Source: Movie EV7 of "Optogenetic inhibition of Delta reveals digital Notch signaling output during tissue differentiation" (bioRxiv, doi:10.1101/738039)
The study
The authors replace the Notch ligand Delta in Drosophila with a version carrying the light-sensitive plant protein CRY2 (Delta::CRY2), designed so that blue light can perturb Delta. They use it in living embryos to ask how Notch signalling input relates to transcription of its target gene sim in the mesectoderm.

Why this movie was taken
It is one of a series in which blue light starts at different times after the onset of nuclear cycle 14. Here it starts at once (called 0 min of signalling). The embryo carries Delta::CRY2, MCP-GFP and a sim-MS2 reporter. MCP-GFP binds nascent sim-MS2 RNA, so a bright spot marks a nucleus transcribing the reporter. Single greyscale panel; each frame is a confocal maximum projection of 63 slices 0.4 µm apart, one every 30 s. Recording began when spots were visible and ran until the onset of ventral furrow formation. The clock appears to be min:s, 00:00 to 05:30. Scale bar 10 µm.

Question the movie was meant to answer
How many reporter spots are there, where are they, and do their number or brightness change over time under this light regime?

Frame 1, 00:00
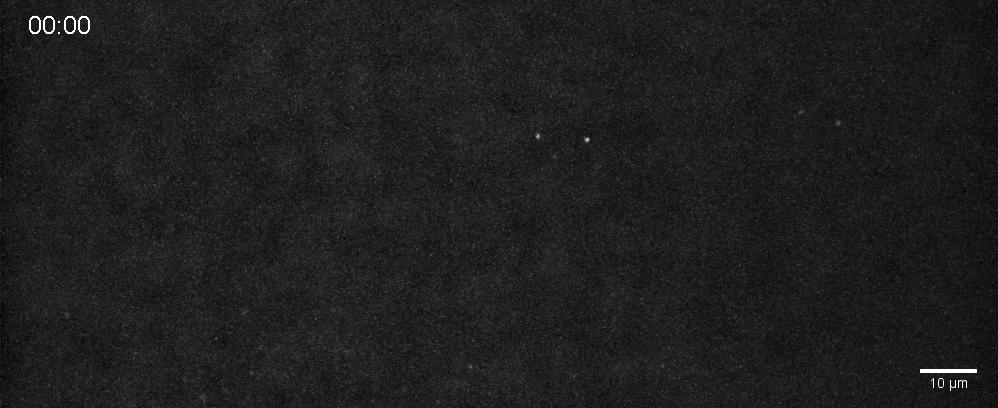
The ventral Drosophila embryo is in nuclear cycle 14, when the sheet of nuclei is being enclosed into cells and the mesectoderm is specified. In normal embryos, this is a single row of cells along each side of the mesoderm. From other work, Delta acting from the mesoderm activates Notch in these neighbours. The cleaved Notch intracellular domain joins Su(H), and with Dorsal and Twist it switches on sim, while Snail keeps sim off in the mesoderm. MCP-GFP collects on the MS2 loops of nascent RNA, so a spot reports a locus being transcribed now, not accumulated product.

Blue light makes CRY2 oligomerise, which probably impairs Delta's ability to activate Notch. Light from the onset of cycle 14 therefore asks whether sim can fire without an initial period of normal signalling.

Very few nuclei are transcribing detectably. Two strong spots lie about 9 µm apart, consistent with separate nuclei, and two weaker ones lie farther along roughly the same line, perhaps parts of one mesectoderm row. A few fainter points toward the opposite side could be weak loci of the second row or just noise. Most of the field has only diffuse, unbound MCP-GFP. This sparseness fits reduced Notch input, but one frame cannot separate that from early activation or gaps between bursts.

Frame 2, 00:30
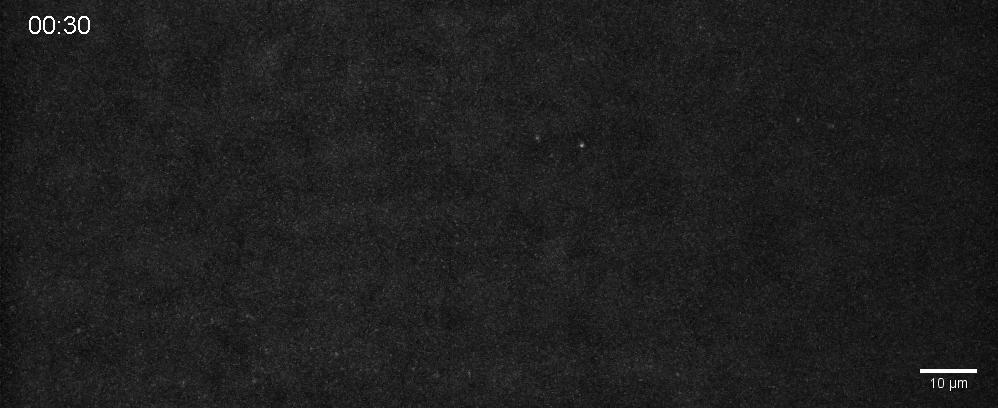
The few active sim loci are not being joined by clear new ones, and most have weakened together. Of the two strong neighbouring loci, one has lost about half of its MCP-GFP signal in 30 s, and the brighter one, though still the clearest, has lost nearly a third. In the weak pair farther along the row, one member has also lost about a third and the other has barely changed. Diffuse MCP-GFP has not fallen, so bleaching would not explain this.

A dimmer spot means fewer nascent transcripts on the gene. Probably finished RNAs are being released faster than new polymerases start, as in coinciding gaps between bursts or when Notch input falls. The losses on three of four genes make a shared cause possible, but one interval, with signals this close to noise, cannot tell these apart.

The surviving spots have shifted together by roughly 1 µm, suggesting slight tissue or embryo movement rather than loci switching off and others on. A few faint points near the opposite side recur, which slightly favours weak loci there, but they remain uncertain.

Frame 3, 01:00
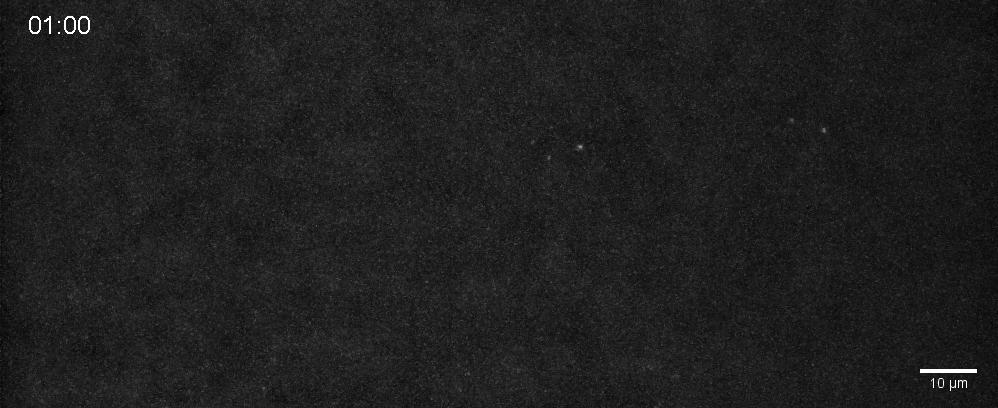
The few active sim loci are changing independently rather than shutting down together. In the weak pair farther along the row, one locus has roughly doubled its MCP-GFP signal and is now the clearer of the two, so its gene probably loaded more polymerases over these 30 s. The weakening neighbour of the brightest locus has meanwhile sunk almost into background, while the brightest stays on. A faint spot about 6 µm from it, roughly one nuclear spacing, is now visible; it was barely above noise at the same relative place before, so it may be another nucleus transcribing weakly.

Gain and loss side by side favour bursting at individual genes over a steady, shared fall in Notch input, which the previous interval left open. Noise still limits this. The count remains at about four or five, so recruitment of new nuclei is at most slight.

Most of the faint points toward the opposite side have not recurred. One, about 40 µm across from the row, has now lasted three frames, so a weak locus there remains possible, though isolated.

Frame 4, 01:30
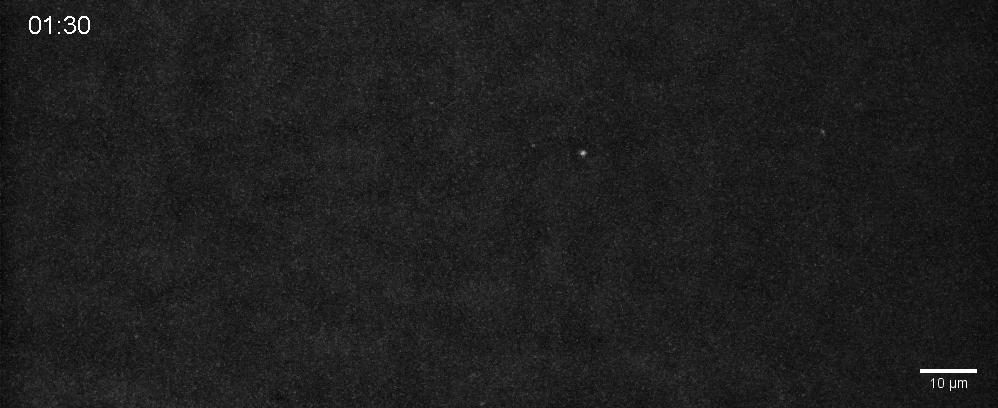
The sim reporter is now firing strongly in one nucleus and falling quiet in most of the others. The brightest locus has gained about half again in MCP-GFP signal since the last frame and now exceeds its starting level, so polymerases are probably loading faster than finished transcripts leave. Along the row, one member of the weak pair has dropped below detection, and the one that had gained signal has dimmed by about a third. The fading neighbour of the brightest locus is barely visible.

The faint spot about 6 µm from the brightest locus has fallen below detection, so if it was a nucleus starting to transcribe, it did so only weakly and briefly. A strong gain on one gene while weak ones fall argues against a shared fall in Notch input, uniform shutdown or bleaching. Perhaps residual input is near the threshold for sim and only an occasional nucleus sustains firing, but gaps between bursts remain possible.

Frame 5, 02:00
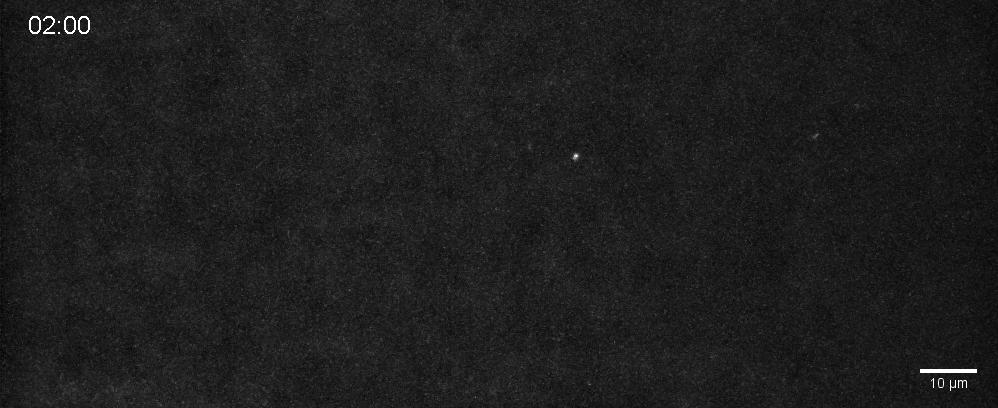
The one strongly firing sim locus is increasing its output, and no clear new nucleus has joined it. Its MCP-GFP signal has risen by roughly another third, to more than twice its level at 00:30, so new polymerases are probably still loading faster than finished transcripts leave. The spot is also slightly broader, which might reflect replicated sister copies of the reporter separating, or just more signal and movement during the stack.

Farther along the row, the weak locus persists as a dim, smeared spot, and the fading neighbour of the brightest locus is at best a trace. The weak loci have not clearly rebounded, but they are no longer declining. A rise on one gene while others stay low still fits Notch input near threshold, with one nucleus sustaining activity, but does not exclude bursting.

The two clear loci have moved together by about 1.4 µm, consistent with tissue or whole-embryo movement rather than new firing sites. The rest of the field shows no convincing transcription, though a very faint point about 9 µm from the weak locus has lasted two frames.

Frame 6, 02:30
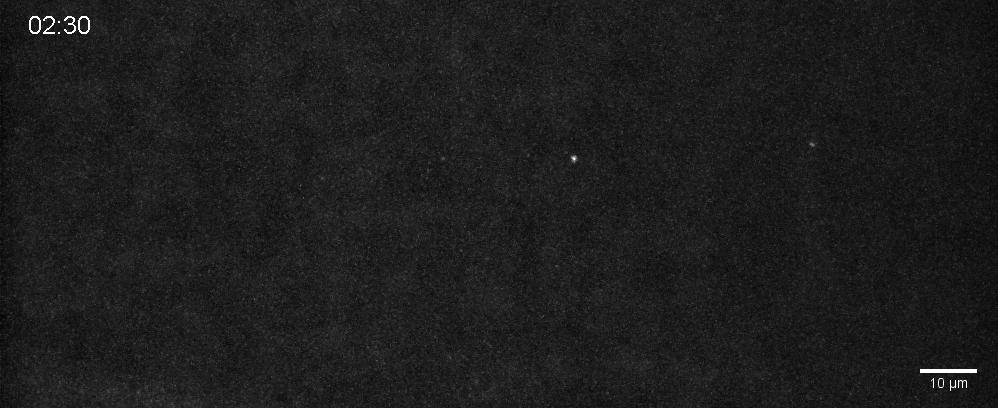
The same sim locus keeps firing, and a second, weaker one is holding its activity rather than shutting off. The dominant MCP-GFP spot is about as bright as before, so initiation there still roughly balances transcript release. Farther along the row, the weak locus is now more compact and perhaps slightly brighter. This makes a steady shared fall in Notch input less likely over this interval, although the change is near noise.

Two very faint points have appeared about 23 and 44 µm from the dominant locus, on its other side and roughly in line with the row. They could be mesectoderm nuclei beginning to transcribe, but earlier candidates this faint did not last. The fading neighbour remains a trace.

The weak locus moved about 1.7 µm and the dominant one only about 0.5 µm, so local nuclear or chromatin motion probably adds to any tissue drift. Confident activity is still limited to two nuclei, consistent with sparse, weakly supported sim activation.

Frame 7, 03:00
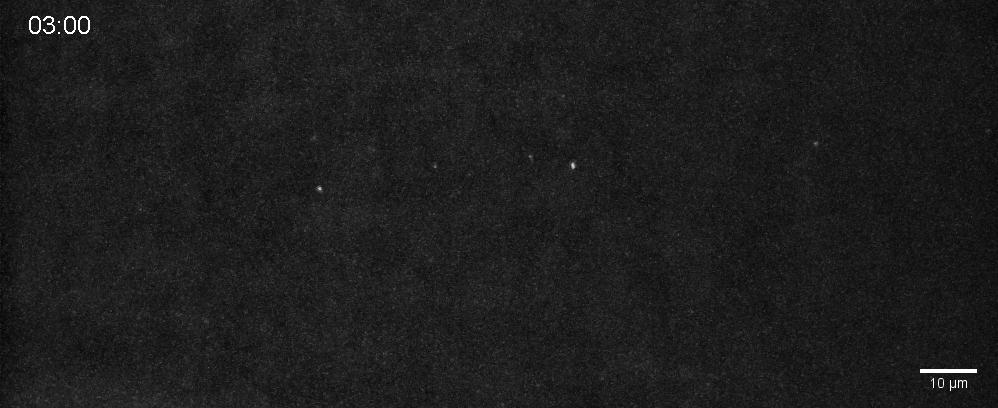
A second sim locus has switched on strongly. The faint point about 44 µm from the dominant locus now has a compact MCP-GFP spot nearly as bright, so several polymerases probably began transcribing the gene within about 30 s, as at the start of a burst. The point 23 µm away has also persisted and brightened slightly, so my doubts about these two candidates are weakened. The fading neighbour of the dominant locus is weakly visible again, probably the same gene re-firing, which favours gaps between bursts over permanent shutoff.

The dominant locus keeps firing while the weak one on its other side dims slightly, so the genes are still changing independently. Residual Notch input, or other sim activators, can evidently still support new firing under light. Even so, about five active loci fall far short of a continuous mesectoderm row.

The dominant locus and the two brightening ones moved together by 1.4–1.9 µm, the far weak one by less, suggesting uneven tissue movement. A faint point about 9 µm to one side of the new bright locus remains unconfirmed.

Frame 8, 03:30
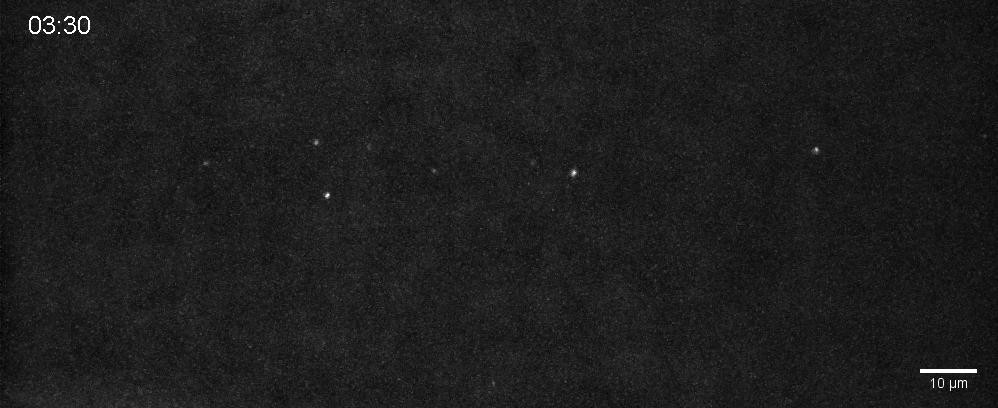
More sim loci are firing now than at any earlier point, and most are rising together despite the light. The point about 9 µm to one side of the recently activated locus has become a clear MCP-GFP spot, confirming that candidate. The weak locus at the far end of the row has more than doubled, the recently activated locus has gained about half again, and the dominant one about a quarter. These genes have probably all loaded more polymerases. A faint new spot about 20 µm beyond the candidate may be another nucleus starting, but it must persist.

The dominant locus's neighbour weakens slightly, and the weak locus between the strong pair shows little change. A nearly shared gain is less expected from purely independent bursting. It may reflect rising Notch input or slowly accumulating co-activators. In unperturbed embryos, mesectoderm nuclei switch a sim reporter on within a few minutes of each other (PMC6706658), and this may be a sparse version of that. A progressive fall in input is now less likely.

The newly confirmed locus and its strong neighbour lie across rather than along the row, suggesting an uneven row or activation outside a single file. Large silent gaps remain, although a very faint spot about 9 µm along from the confirmed locus could be another nucleus.

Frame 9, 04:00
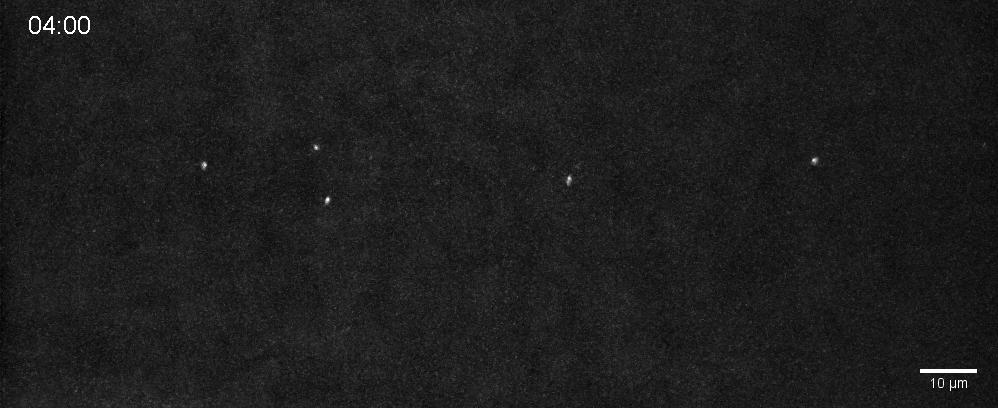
Recruitment of sim loci continues at one end of the row, and the far locus at the other end is also gaining. The faint candidate about 20 µm beyond the recently confirmed locus has become a strong MCP-GFP spot, roughly three times brighter, so its gene probably loaded several polymerases within about 30 s. The confirmed locus has gained almost half, its strong neighbour slightly, and the far locus more than half. Increases this far apart suggest that activation is spreading through the row rather than confined to one end.

The weak loci do not share this. The one between the strong pair has dropped to near background, and the dominant locus's neighbour is no longer convincing. The dominant locus is elongated but has lost almost no total signal. Other loci are stretched in a similar way, so movement during the stack explains it better than fewer nascent transcripts. Five loci are now clear, but roughly 43 µm gaps remain, so few nuclei sustain firing, consistent with limited Notch input.

The loci shift by about 0.5 µm at the newly active end and 1.9 µm at the far end, consistent with slight rotation or uneven tissue movement. A very faint point 30 µm past the far locus moves with it, so it may be real. The faint point toward the opposite side did not persist.

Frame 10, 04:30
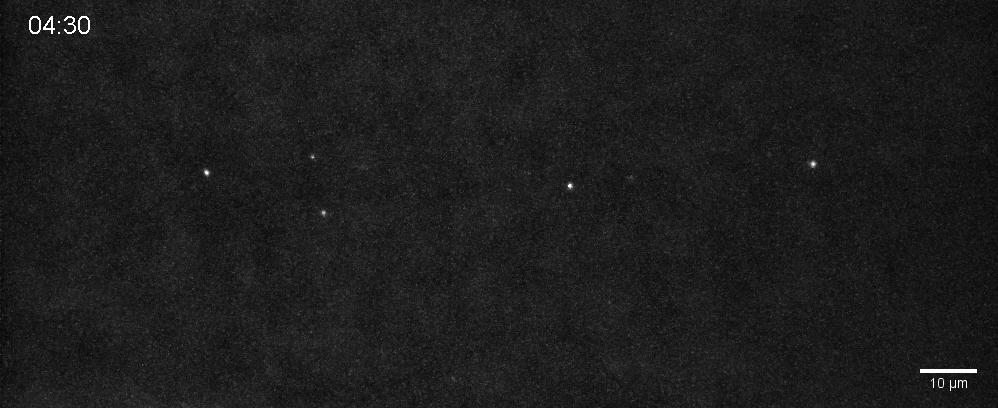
The same five sim loci are still firing, but recruitment has paused and output is shifting among them. The most recently activated locus at the newly active end has become brighter and more compact, so its gene is probably still loading polymerases faster than transcripts leave. The pair about 10 µm apart next to it has dimmed together by more than a third, suggesting fewer nascent transcripts on both genes. Opposite changes in nuclei only about 20 µm apart again fit independent bursting better than a shared fall in Notch input.

The dominant locus is compact and bright again, which supports movement during the stack as the cause of its elongation, and the far locus holds steady. A trace about 11 µm from the dominant locus lies on the side away from its intermittent neighbour, so it would be a different nucleus starting to fire, if it is real. The neighbour itself stays near background. The very faint point past the far locus has almost gone, weakening that candidate.

The loci moved by about 0.7 to 2.4 µm, most in the dimming pair, consistent with uneven tissue movement. The 43 µm silent gaps remain, so activation is still sparse.

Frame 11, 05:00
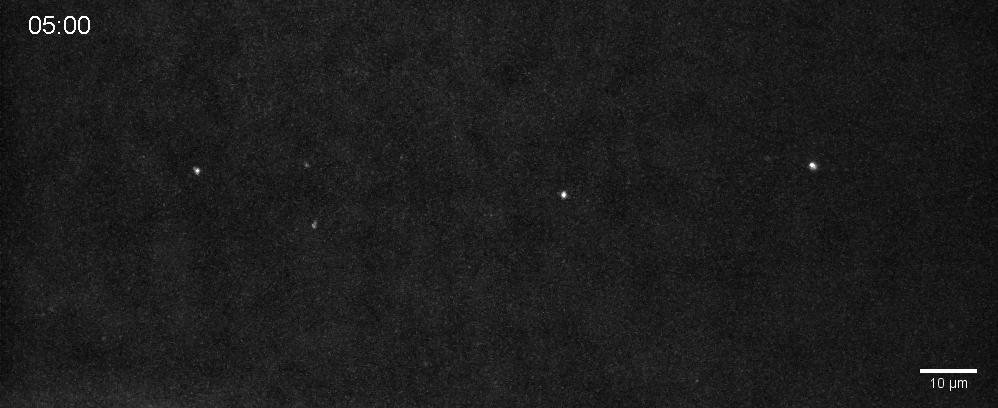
Transcription is winding down in one pair of sim loci while the strongest genes hold or rise. The pair about 10 µm apart has dimmed for a second interval, by about a quarter and a third, though both remain detectable and one is elongated. These two genes are probably releasing finished transcripts faster than new polymerases load. The strong locus beside them at the end of the row has kept its MCP-GFP signal. The dominant locus has gained about a fifth, and the far locus about half, probably from renewed initiation, and is now the brightest in the field.

Because the two falling loci are neighbours, a very local drop in Notch input is possible, but the steady locus only about 20 µm away argues against a broader one. Coinciding gaps between bursts explain the pair equally well. Movement may also have spread the elongated signal, as this locus moved about 2.7 µm while the far one moved only 0.3 µm.

The dominant locus's old neighbour has not re-fired, and the trace on its other side has weakened. A trace about 8 µm from the far locus, barely visible in the last frame too, is unconfirmed, so there is no clear recruitment and the long silent gaps persist.

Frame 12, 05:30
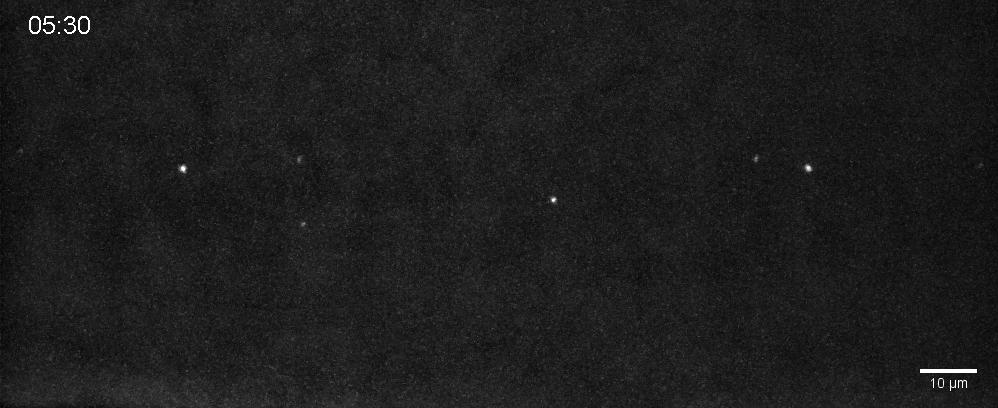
The end locus of the sim row is now firing more strongly than at any earlier time. It has gained at least a third more MCP-GFP signal in 30 s on top of steady activity, so its gene is probably loading polymerases faster than transcripts leave. Of the dim pair next to it, one has recovered slightly while the other has weakened for a third interval. The pair's losses are therefore no longer in step, so the very local drop in Notch input I raised last time is less likely than separate gaps between bursts. The dominant and far loci keep firing, both slightly below their last level.

The trace beside the far locus has doubled into a weak spot about 9 µm away, supporting a newly active nucleus. The faint point 30 µm past the far locus is visible again at the same spacing, so it may be a real locus firing intermittently. Another faint point has appeared about 28 µm beyond the end locus, but in one frame only.

The recording ends with about six detectable loci, more than early on, but still separated by long silent gaps and with no convincing second row. Under light from the onset of cycle 14, individual genes can still fire, while few nuclei do so at once. Without an unperturbed embryo for comparison, weakened Notch input remains the likely cause, not a demonstrated one.

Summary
In normal embryos, Delta from the mesoderm activates Notch in the adjoining mesectoderm, where the Notch intracellular domain and Su(H), with Dorsal and Twist, switch on sim. Here blue light, applied from the onset of cycle 14, probably weakens that input by clustering Delta::CRY2. MCP-GFP spots report genes being transcribed at that moment.

At 00:00 two loci fire strongly and two weakly, and most weaken by 00:30. By 01:30 only one stays strong, with one weak locus and a trace, but that one more than doubles between 00:30 and 02:00. New firing appears at 02:30–03:00, when a locus about 44 µm from the dominant one switches on. Most loci then rise together, and by 04:00 five are clear along roughly one row. From 04:00 two neighbours about 10 µm apart weaken, while the other three hold or rise. About six are detectable at 05:30.

The first half is dominated by gene-by-gene gains and losses, as expected from bursting. The near-shared rise at 03:00–04:00 suggests some common input as well. Nuclei can therefore still transcribe sim under light, but few do so at once.

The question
The movie answers this partly. It shows about four spots at 00:00, two or three at 01:30, roughly five or six at 03:00–03:30, five clear ones at 04:00 and about six at 05:30, plus uncertain faint points. They lie along one sparse, slightly uneven row with silent gaps of about 36 and 44 µm at the end. Number dips and then rises. The strongest spots end about twice as bright as the strongest at 00:00, so brightness rises overall, with local losses.

Counts near threshold are uncertain because of noise and movement during the stack. No second row is convincing. Four companion movies (EV3–EV6) also show only one row in the field, so the other probably lies outside the image. At 05:30, by the same brightness cutoff, they show roughly 8 to 18 spots against 6 here, and they keep running for 7.5 to 13.5 min. This embryo is the sparsest, but only narrowly so against one of them, and I could not confirm their light conditions. One embryo cannot establish that light causes the sparseness. Exciting MCP-GFP probably also activates CRY2, so an embryo with untagged Delta under the same light would be the cleaner control.

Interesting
First, the dominant locus is detectable in every frame while others flicker. The weak far locus is too, and it becomes the brightest in the field by 05:00. In earlier work, more Notch intracellular domain lengthened bursts rather than making them more frequent, and normal mesectoderm fired sim in a sustained way (PMC6706658). These two cells may therefore receive more residual Notch input, or simply be in long bursts. The persistence is clear, but the cause is a guess. Longer tracking alongside a Notch activity sensor or Delta imaging would test this.

Second, genes may re-fire after short silences. The dominant locus's neighbour sank to a trace at 02:30, returned at 03:00 and was gone by 05:00. The weak spot beside the far locus at 05:30, which I called newly active, could be the early partner seen at 00:00–01:00, on the same side, although their spacing differs (about 7 versus 9 µm). I am moderately sure of the first and unsure of the second. Faster imaging with a nuclear marker would settle identity.

Third, the dominant and far loci shifted mostly across the row, by about 12 and 9.5 µm over the movie. This could be tissue movement before furrowing or embryo drift. The shift is clear, its origin is not. Membrane and vitelline-membrane markers would separate them.

